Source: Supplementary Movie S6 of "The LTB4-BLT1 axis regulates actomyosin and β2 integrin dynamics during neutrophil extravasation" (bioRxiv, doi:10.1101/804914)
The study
The authors inject heat-killed E. coli bioparticles into the hind footpad of anaesthetised mice, transfer labelled bone-marrow neutrophils into the blood, and film them by intravital two-photon microscopy. They ask what the lipid signal LTB4 does in neutrophils within blood vessels. Alox5-/- cells cannot make LTB4.

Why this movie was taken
To follow the adhesion receptor β2-integrin (Itgb2) in single neutrophils in live mice. Left panel: WT neutrophils; right panel: Alox5-/- neutrophils; both recipients are Alox5-/- mice, about 1 h after inflammation. Magenta: CellTracker, cytoplasm. White: fluorescent anti-Itgb2 antibody (M18/2), added before transfer. Blue: anti-CD31, blood vessels. Maximum intensity projections of z-stacks, deconvolved, roughly 5-10 s apart. Each panel has its own clock (min:sec), reaching 12:00 on the left and 8:38 on the right; the legend says about 6-9 min. Scale bar 5 µm.

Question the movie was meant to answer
Where is Itgb2 in the neutrophils over time, how do the cells behave in the vessel, and do WT and Alox5-/- cells differ?

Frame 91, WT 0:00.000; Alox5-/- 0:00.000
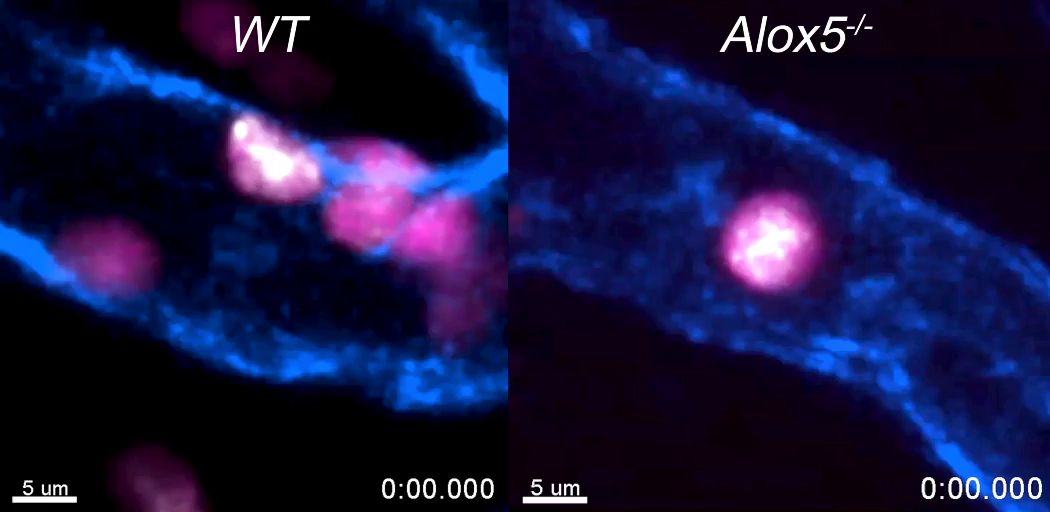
Neutrophils in inflamed small vessels normally roll on selectins, then arrest when chemoattractants switch β2-integrins to a state that binds endothelial ICAM-1; they then flatten, crawl and may exit between endothelial cells. LTB4, made by neutrophils through Alox5, is known from other work to act on the same cell and its neighbours. Because both hosts lack Alox5, the transferred WT cells should be the main LTB4 source on the left, while the right has essentially none. The experiment therefore asks whether neutrophil-made LTB4 shapes Itgb2 distribution and behaviour on the vessel wall. The antibody was bound before transfer, so it follows that receptor pool, including any later internalised, and does not report integrin activation.

At the start, one WT neutrophil lies along the CD31-lined wall and is probably adherent, with Itgb2 in a compact spot at one tip and a larger central patch; one frame cannot say whether this is polarity. Several WT neighbours cluster beside it with much weaker Itgb2 signal, perhaps from uneven labelling. CellTracker from one of them extends across the CD31 line, so it may be part-way through the wall or lie over its curve. The Alox5-/- neutrophil is round, about 7 µm across, with Itgb2 in broad patches over its middle and no evident front or rear. It overlies the lumen, but the projection cannot show whether it touches endothelium above or below. One frame cannot establish movement or a genotype difference.

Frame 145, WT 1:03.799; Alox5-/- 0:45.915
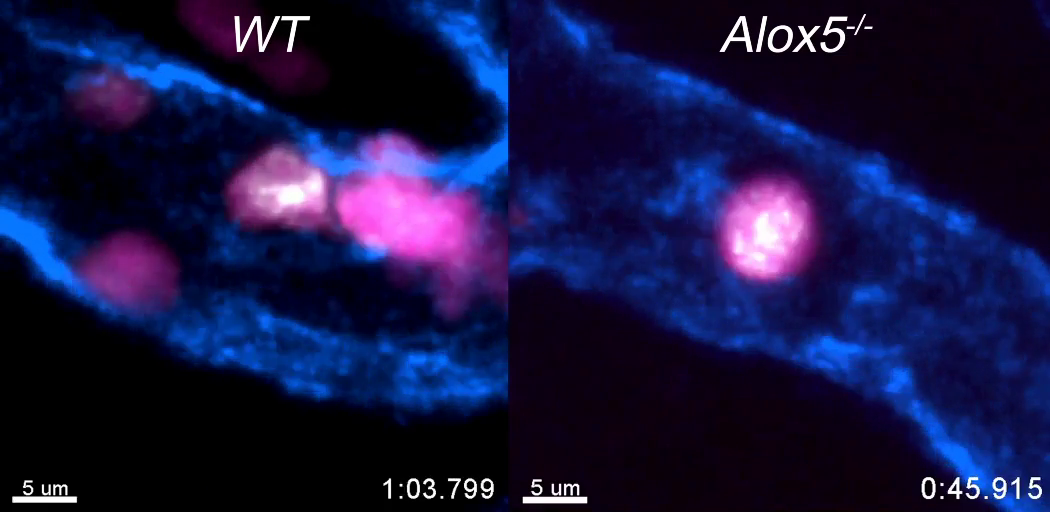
The tracked WT neutrophil stays in the vessel but reorganises: it rounds up over the first half-minute, its body shifts about 2-3 µm away from the nearby wall, and by 1:03 it is angular, with Itgb2 drawn into a bar toward the side facing its neighbours. The tip spot is gone within about 9 s, so it marked no stable pole. Staying put fits adhesion, probably with actomyosin moving receptor and reshaping the cell; rotation could also move the patches.

Other WT neutrophils pass without lasting arrest. A second strongly Itgb2-labelled cell lies upstream along the same wall at about 18 s, and at 27 s a very bright cell is at the downstream edge of view. If these are one cell, it covered about 25 µm in 9 s, which fits rolling or loose transit. A weakly labelled cell crosses near the opposite wall at 45 s and is gone by 54 s. The weakly labelled neutrophil held by that wall creeps only about 2 µm.

The Alox5-/- neutrophil stays round and nearly in place, its Itgb2 patches shuffling without settling at one pole. It is probably held but unpolarised; one cell cannot assign this to missing LTB4.

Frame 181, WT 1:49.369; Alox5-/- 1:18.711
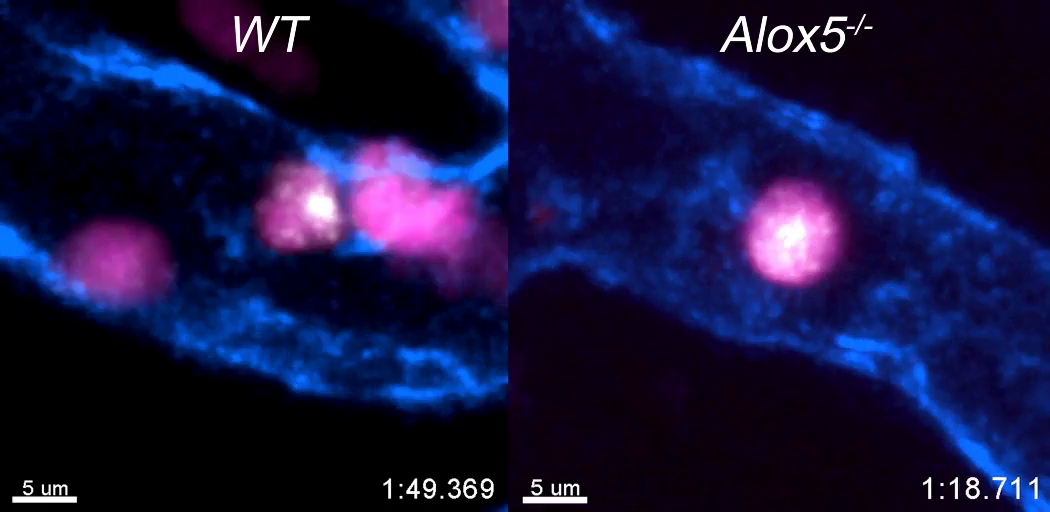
The tracked WT neutrophil now gathers Itgb2 on the side facing its neighbours while its body creeps about 2 µm that way relative to the vessel wall. From 1:22 the receptor bar shifts to that side, briefly elongates at 1:40, and is a compact spot by 1:49, when the cell is shorter and rounder. Several frames of one-sided signal suggest polarisation, probably actomyosin-driven receptor flow or clustering. Rotation remains possible, and this short shift does not show whether the spot marks front or rear.

A weakly labelled neutrophil appears near the upstream wall at 1:31; one overlaps the tracked cell at 1:40 and is gone by 1:49. If it is the same cell, it covered roughly 15 µm in 9 s, which fits rolling, while the tracked cell holds on.

The Alox5-/- neutrophil stays round, its Itgb2 patches only shuffling. Its late 2 µm displacement matches a shift of the vessel wall, so it is tissue motion and not crawling. The two cells now differ, but they are only one per genotype.

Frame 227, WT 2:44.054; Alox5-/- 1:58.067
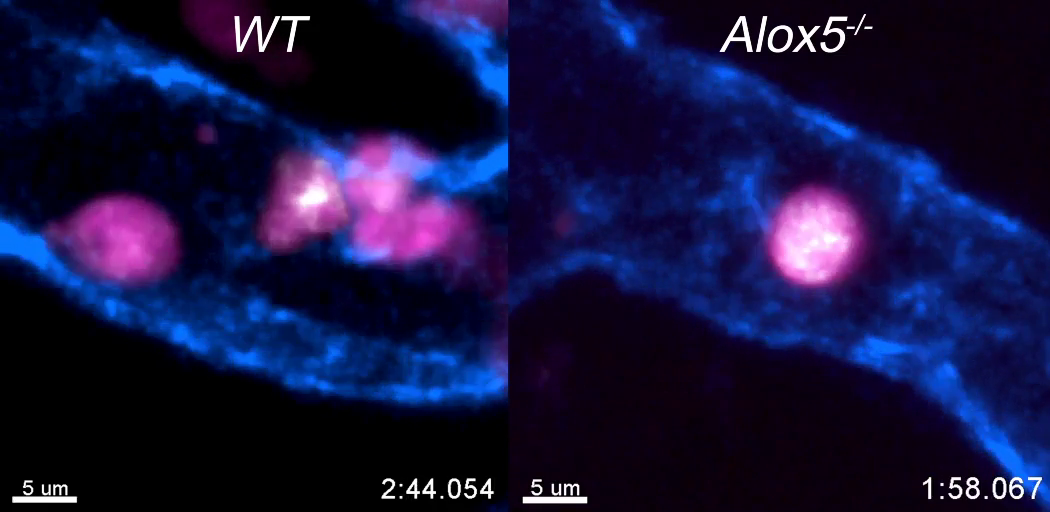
The tracked WT neutrophil holds its place in the vessel while repeatedly remodelling its shape and Itgb2. The receptor stays on the side facing its neighbours until about 2:25, then lies nearer the middle of a smaller, angular cell by 2:34-2:44. The asymmetry therefore lasts tens of seconds but is not fixed, fitting actomyosin-driven redistribution, although rotation could contribute.

Other WT neutrophils keep passing: two appear upstream at 1:58 and are gone by 2:07. Another, with an Itgb2 spot at its edge, appears at 2:16. The tracked cell's brief enlargement at 2:25 is probably this cell overlapping it; if so, it travelled at about 2 µm/s, consistent with rolling.

The weakly labelled neutrophil shifts about 2 µm, mostly away from its wall, and becomes teardrop-shaped, with a narrow upstream tail. It is probably still anchored there by a membrane tether or uropod while flow pulls its body.

The Alox5-/- neutrophil remains round, with Itgb2 in shifting, dispersed patches, and its small displacement again follows the vessel wall.

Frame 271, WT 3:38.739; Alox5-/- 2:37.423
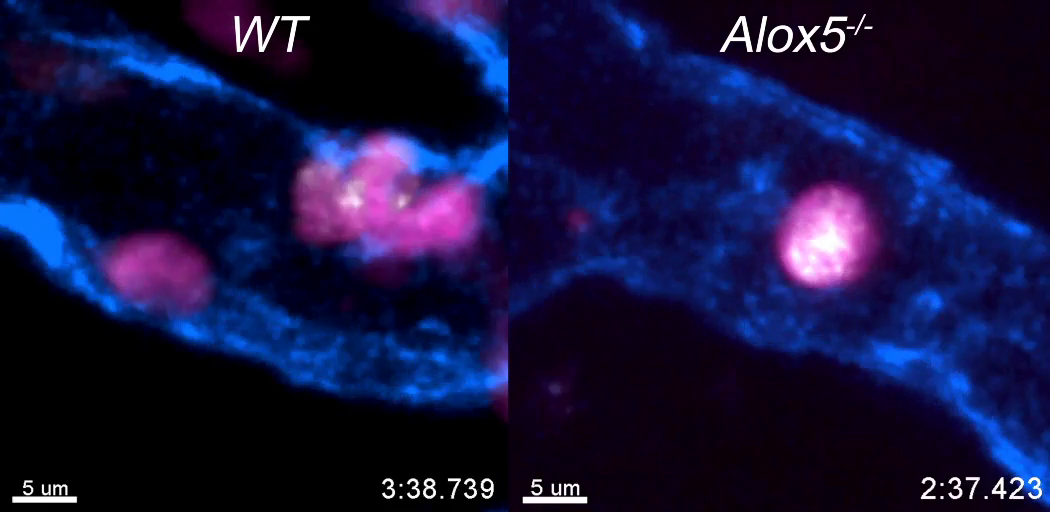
The tracked WT neutrophil creeps another 2 µm or so toward its neighbours and closes the gap, with Itgb2 first gathered on the side facing them. The mid-cell patch of 2:44 is a compact contact-side cluster by 3:02-3:11, then fades and breaks up from 3:20. By 3:38 small spots remain near the contact, plus another deeper in the cluster. The return of Itgb2 to this side, in the direction of creep, favours front-directed polarity over random tumbling. The break-up is probably cluster dispersal or internalisation, but rotation, or bleaching, could also dim it. The deeper spot may belong to a neighbour or to the tracked cell extending over it.

The weakly labelled neutrophil moves 3-4 µm downstream and toward its wall in 55 s, losing its upstream tail and settling as an oval against the endothelium. That slow, steady pace fits crawling with rear retraction, weakening my view of a body pulled off by flow.

The Alox5-/- neutrophil barely moves; Itgb2 stays broad and only mildly lopsided.

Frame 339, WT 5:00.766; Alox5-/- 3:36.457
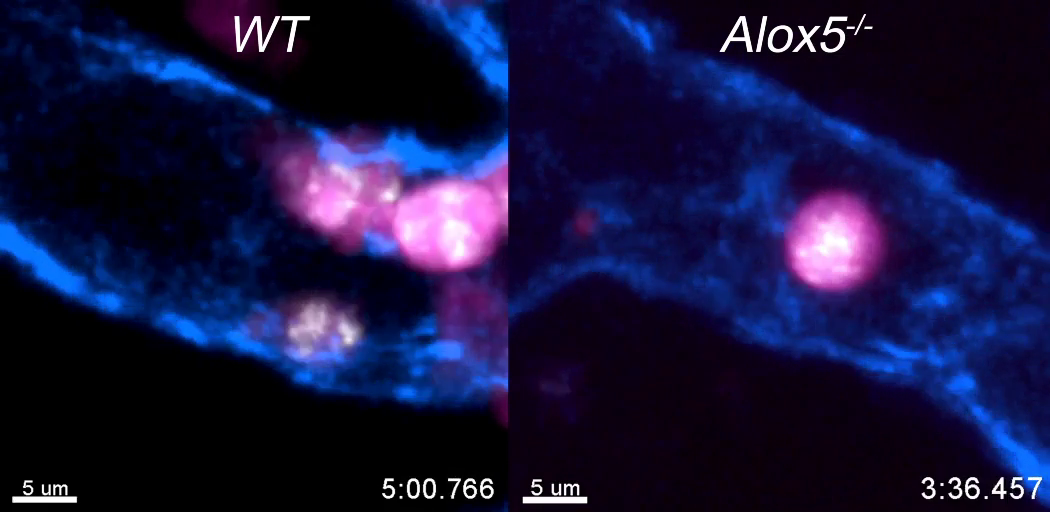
Neutrophils in the WT vessel are exchanging quickly: one lets go while others arrive. The weakly labelled neutrophil stretches and slides about 5 µm downstream at 3:47 and is gone by 3:56, so the settled oval I described was not firm adhesion. An Itgb2-labelled neutrophil passes just downstream of it at 3:47, so a collision or a surge of flow may have pulled it loose. A strongly Itgb2-labelled cell, drawn out over roughly 20 µm along the same wall at 4:33, partly because it moves during the z-stack, is compact farther downstream at 4:42 and still there at 5:00. That fits rolling at 1-2 µm/s followed by arrest, probably through integrin-ICAM-1 bonds, although 18 s is short. Its Itgb2 lies in several clusters without one pole.

The tracked WT neutrophil regains a compact Itgb2 cluster near its neighbours from 3:47 to 4:33, arguing against bleaching or lasting internalisation at 3:38; the signal then spreads into patches. A neighbour whose tip lay across the CD31 line at 3:38 is rounded on the luminal side by 4:33, perhaps a probing protrusion drawn back, though tissue shift could contribute. At 5:00 another bright neutrophil overlaps the group, so the tracked cell's outline is uncertain.

The Alox5-/- neutrophil remains round and held, with broadly spread Itgb2.

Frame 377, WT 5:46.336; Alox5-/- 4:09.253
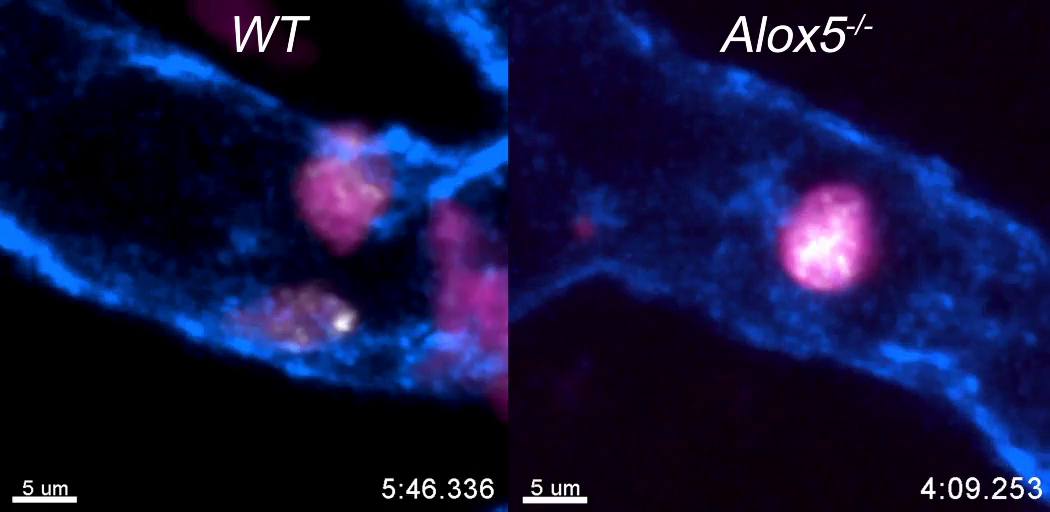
The newly arrived WT neutrophil is going from arrest to spreading and polarising on the endothelium. Its downstream end stays within about 1 µm for 45 s while its body extends upstream along the CD31-lined wall, from about 6 to 10-12 µm long, before shortening slightly. As it spreads, its scattered Itgb2 clusters give way to a compact spot at the downstream pole, bright by 5:28 and still there at 5:46. This holding strengthens the case for firm arrest. The spot is probably gathered by actomyosin at an adhesive pole, but without net travel it cannot be called front or rear.

The bright neutrophil seen with the opposite group at 5:00 is gone by 5:09, so it was passing or only briefly tethered. An Itgb2-poor neighbour then withdraws downstream from about 5:37, opening a gap. What remains at that wall, probably the tracked cell overlapped by the small neighbour beside it, has weak, dispersed Itgb2; some of the earlier brightness may have come from overlapping cells.

The Alox5-/- neutrophil remains held and becomes only slightly oval at 4:09, its Itgb2 still broad, without a compact pole.

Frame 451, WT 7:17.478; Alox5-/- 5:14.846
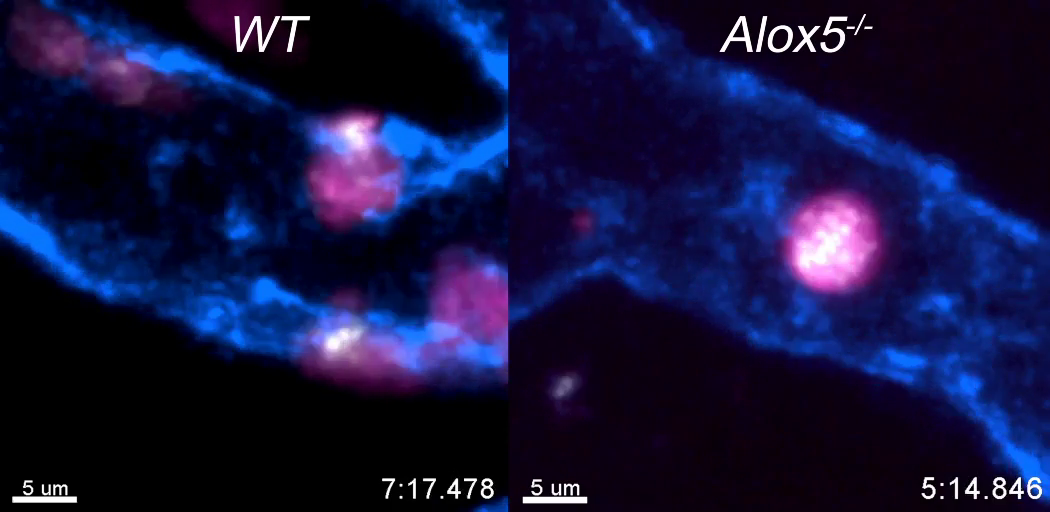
The arrested WT neutrophil now appears to be leaving the vessel by crossing the endothelium. It first gives up its spread shape: by 6:13 it is round and a few micrometres farther into the lumen, with Itgb2 redistributed around its edge. From 6:31 to 6:59 its luminal CellTracker falls to under a tenth while a similar amount appears at or beyond the CD31-lined wall, and Itgb2 is a compact cluster where it crosses. That exchange favours one cell passing through over a second cell outside, although it could still be moving around the vessel's curved side. It fits diapedesis, with cytoplasm squeezed through by actomyosin while Itgb2 trails; in other work, inactive β2-integrin gathers at the uropod of migrating neutrophils (PMC10431918).

At the opposite wall, Itgb2, weak and dispersed at 5:46, forms a cap at or past the CD31 line from 5:55, its peak roughly doubling by 7:08, while the body beneath stays luminal. This may be one cell starting to cross, or a second neutrophil at or behind the wall, since cells overlapped here earlier. Two weakly labelled neutrophils appear upstream at 7:17.

The Alox5-/- neutrophil stays round and luminal, its Itgb2 still broad.

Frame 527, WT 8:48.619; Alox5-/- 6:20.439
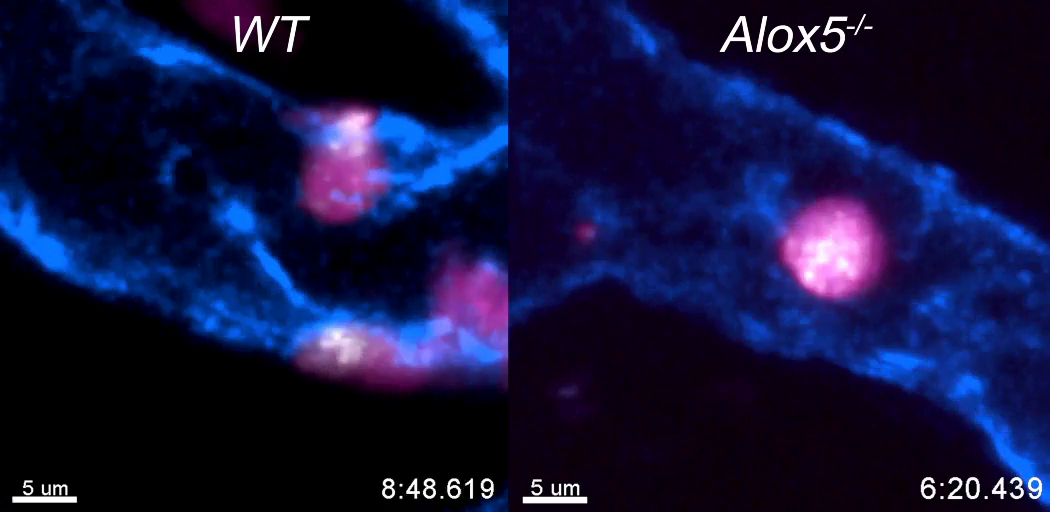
The crossing WT neutrophil appears to finish passing through the endothelium. Its small luminal remnant bulges back briefly at 7:26, faintly Itgb2-positive while the cluster at the wall dims, then shrinks and is gone by about 8:03 as the cluster tightens again; by 8:30 Itgb2 has spread over the body outside. This supports a rear retracting last, probably by actomyosin contraction, with receptor redistributing once the cell is through; a remnant torn off by flow is possible.

The opposite WT neutrophil may be following more slowly. Its luminal body narrows from about 7 to 6 µm while CellTracker flattens along the wall's outer side by 8:48, with Itgb2 between the two parts, perhaps marking adhesion at a crossing neck; a second cell at the wall would look similar. Neutrophils streaming against it at 8:12 are gone by 8:21 without dislodging it.

A CD31-bright patch overlying the vessel, present since 7:17, becomes joined to the wall by a thin strand at 8:12-8:21, which persists to 8:48. A shifted endothelial junction or attached platelets could explain it.

The Alox5-/- neutrophil stays round and held, with broad Itgb2.

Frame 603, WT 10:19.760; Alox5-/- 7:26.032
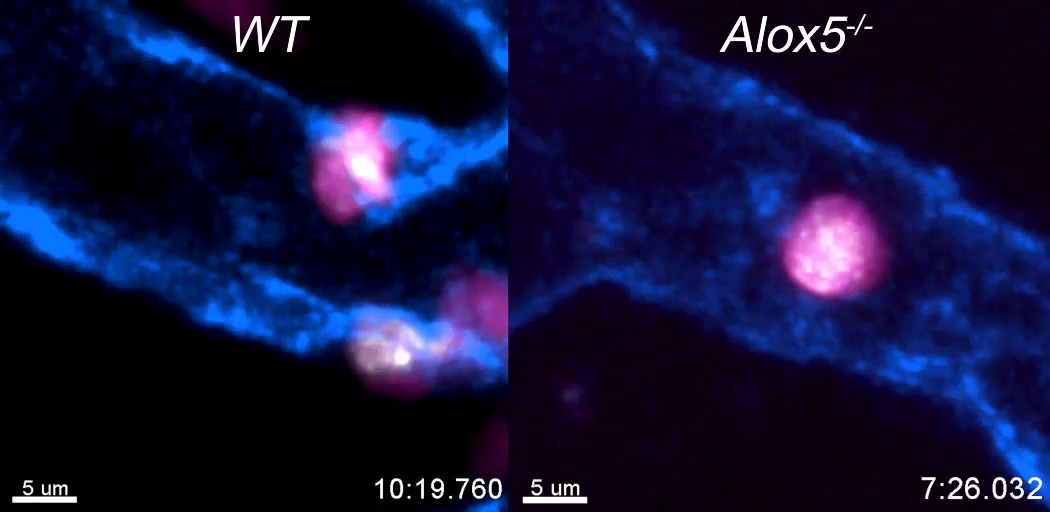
The WT neutrophil that crossed, now apparently outside the endothelium, crawls downstream along the wall's outer side. Its upstream end stays put until about 9:34, then advances about 4 µm by 10:19 as the body shortens; Itgb2 spreads across the cell, then condenses into a small bright spot. This fits actomyosin-driven rear retraction, and sustained travel beside the wall supports exit over mere trapping at it.

The opposite wall probably holds two neutrophils. From 9:43 a much brighter, Itgb2-rich body appears at the wall and extends 2-3 µm lumenward by 10:19, over a dim, round luminal body that keeps its own CellTracker level, as the flattened extension outside withdraws by 10:01. Total Itgb2 signal here rises by more than a third, which is hard to get from one cell whose receptor was labelled before transfer, unless it moved into better view. This weakens the slow-exit reading. The brighter cell may come from behind or beyond the wall; neutrophils can re-enter vessels in other tissues (PMC4504024), but the projection cannot show that here.

The CD31 strand folds down against the wall by 9:34, so it was flexible and temporary.

The Alox5-/- neutrophil remains round and in place, with broad Itgb2.

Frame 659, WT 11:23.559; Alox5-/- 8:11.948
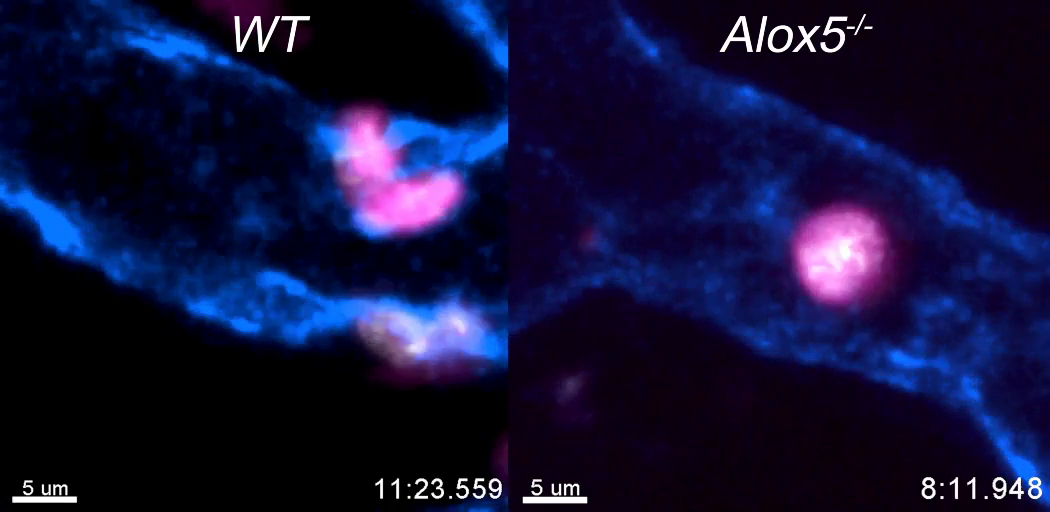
The brighter WT neutrophil at the opposite wall is extending a lobe along the luminal side of the CD31-rich endothelial fold while its other end stays anchored at the wall. The lobe advances about 5 µm downstream in 64 s, a pace that fits crawling led by actin protrusion, and by 11:23 the cell is bent around the fold. The dimmer, rounded body stays sharply distinct beside it at 10:28-10:37 and is then covered or displaced by 11:14. Total CellTracker signal here nearly doubles from its level before the bright cell appeared, so two overlapping neutrophils fit better than one cell pouring its body forward. The compact Itgb2 cluster disperses by 10:28 into patches shared between anchored arm and lobe, slightly stronger in the lobe until 11:05 and in the anchored end by 11:23, so the leading edge carries no lasting receptor cap. Another neutrophil passes at 11:05 and is gone by 11:14.

The neutrophil outside the other wall slows: its upstream end advances only another 1 µm or so by 10:47 and then holds, while Itgb2 condenses to a spot until about 11:05, then spreads. Signal extending downstream could be its own front or a neighbour.

The Alox5-/- neutrophil stays round and held, its small shift largely following the vessel, with broad Itgb2.

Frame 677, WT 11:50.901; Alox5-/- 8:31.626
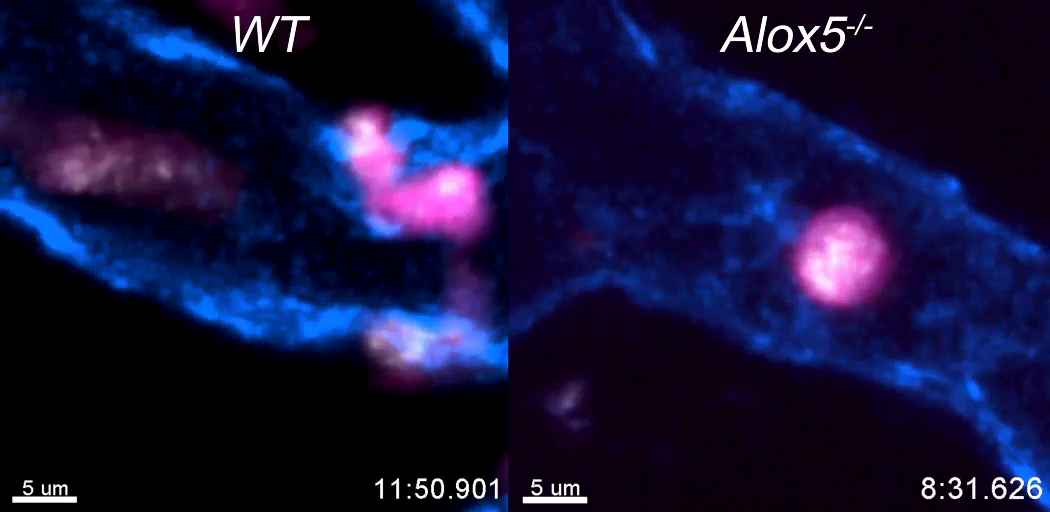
The bright WT neutrophil at the endothelial fold is pouring more of its body into its downstream lobe while its tail stays anchored at the wall. The lobe advances another 2 µm or so in 27 s and becomes broader and blunter as the arm behind it thins, consistent with forward flow of its own cytoplasm. Its dimmer partner can no longer be told apart and may lie hidden behind it in the projection. Itgb2 has stayed brighter at the anchored end than in the lobe since 11:23, with a weaker lobe patch at 11:50, so receptor is probably collecting at a uropod-like rear, as β2-integrin does in other migrating neutrophils (PMC10431918). Actin protrusion could drive the advance, and drag from blood flow could assist it.

A weakly labelled neutrophil enters at the lower wall by 11:32 and extends about 5 µm across the lumen toward this cell by 11:50. It could be a crawling arrival or a loosely tethered cell. Another appears upstream at 11:50, with Itgb2 speckled along about 17 µm, probably elongated by motion during the z-stack.

The lower-wall WT neutrophil still pauses. The Alox5-/- neutrophil stays round and held, with broad Itgb2.

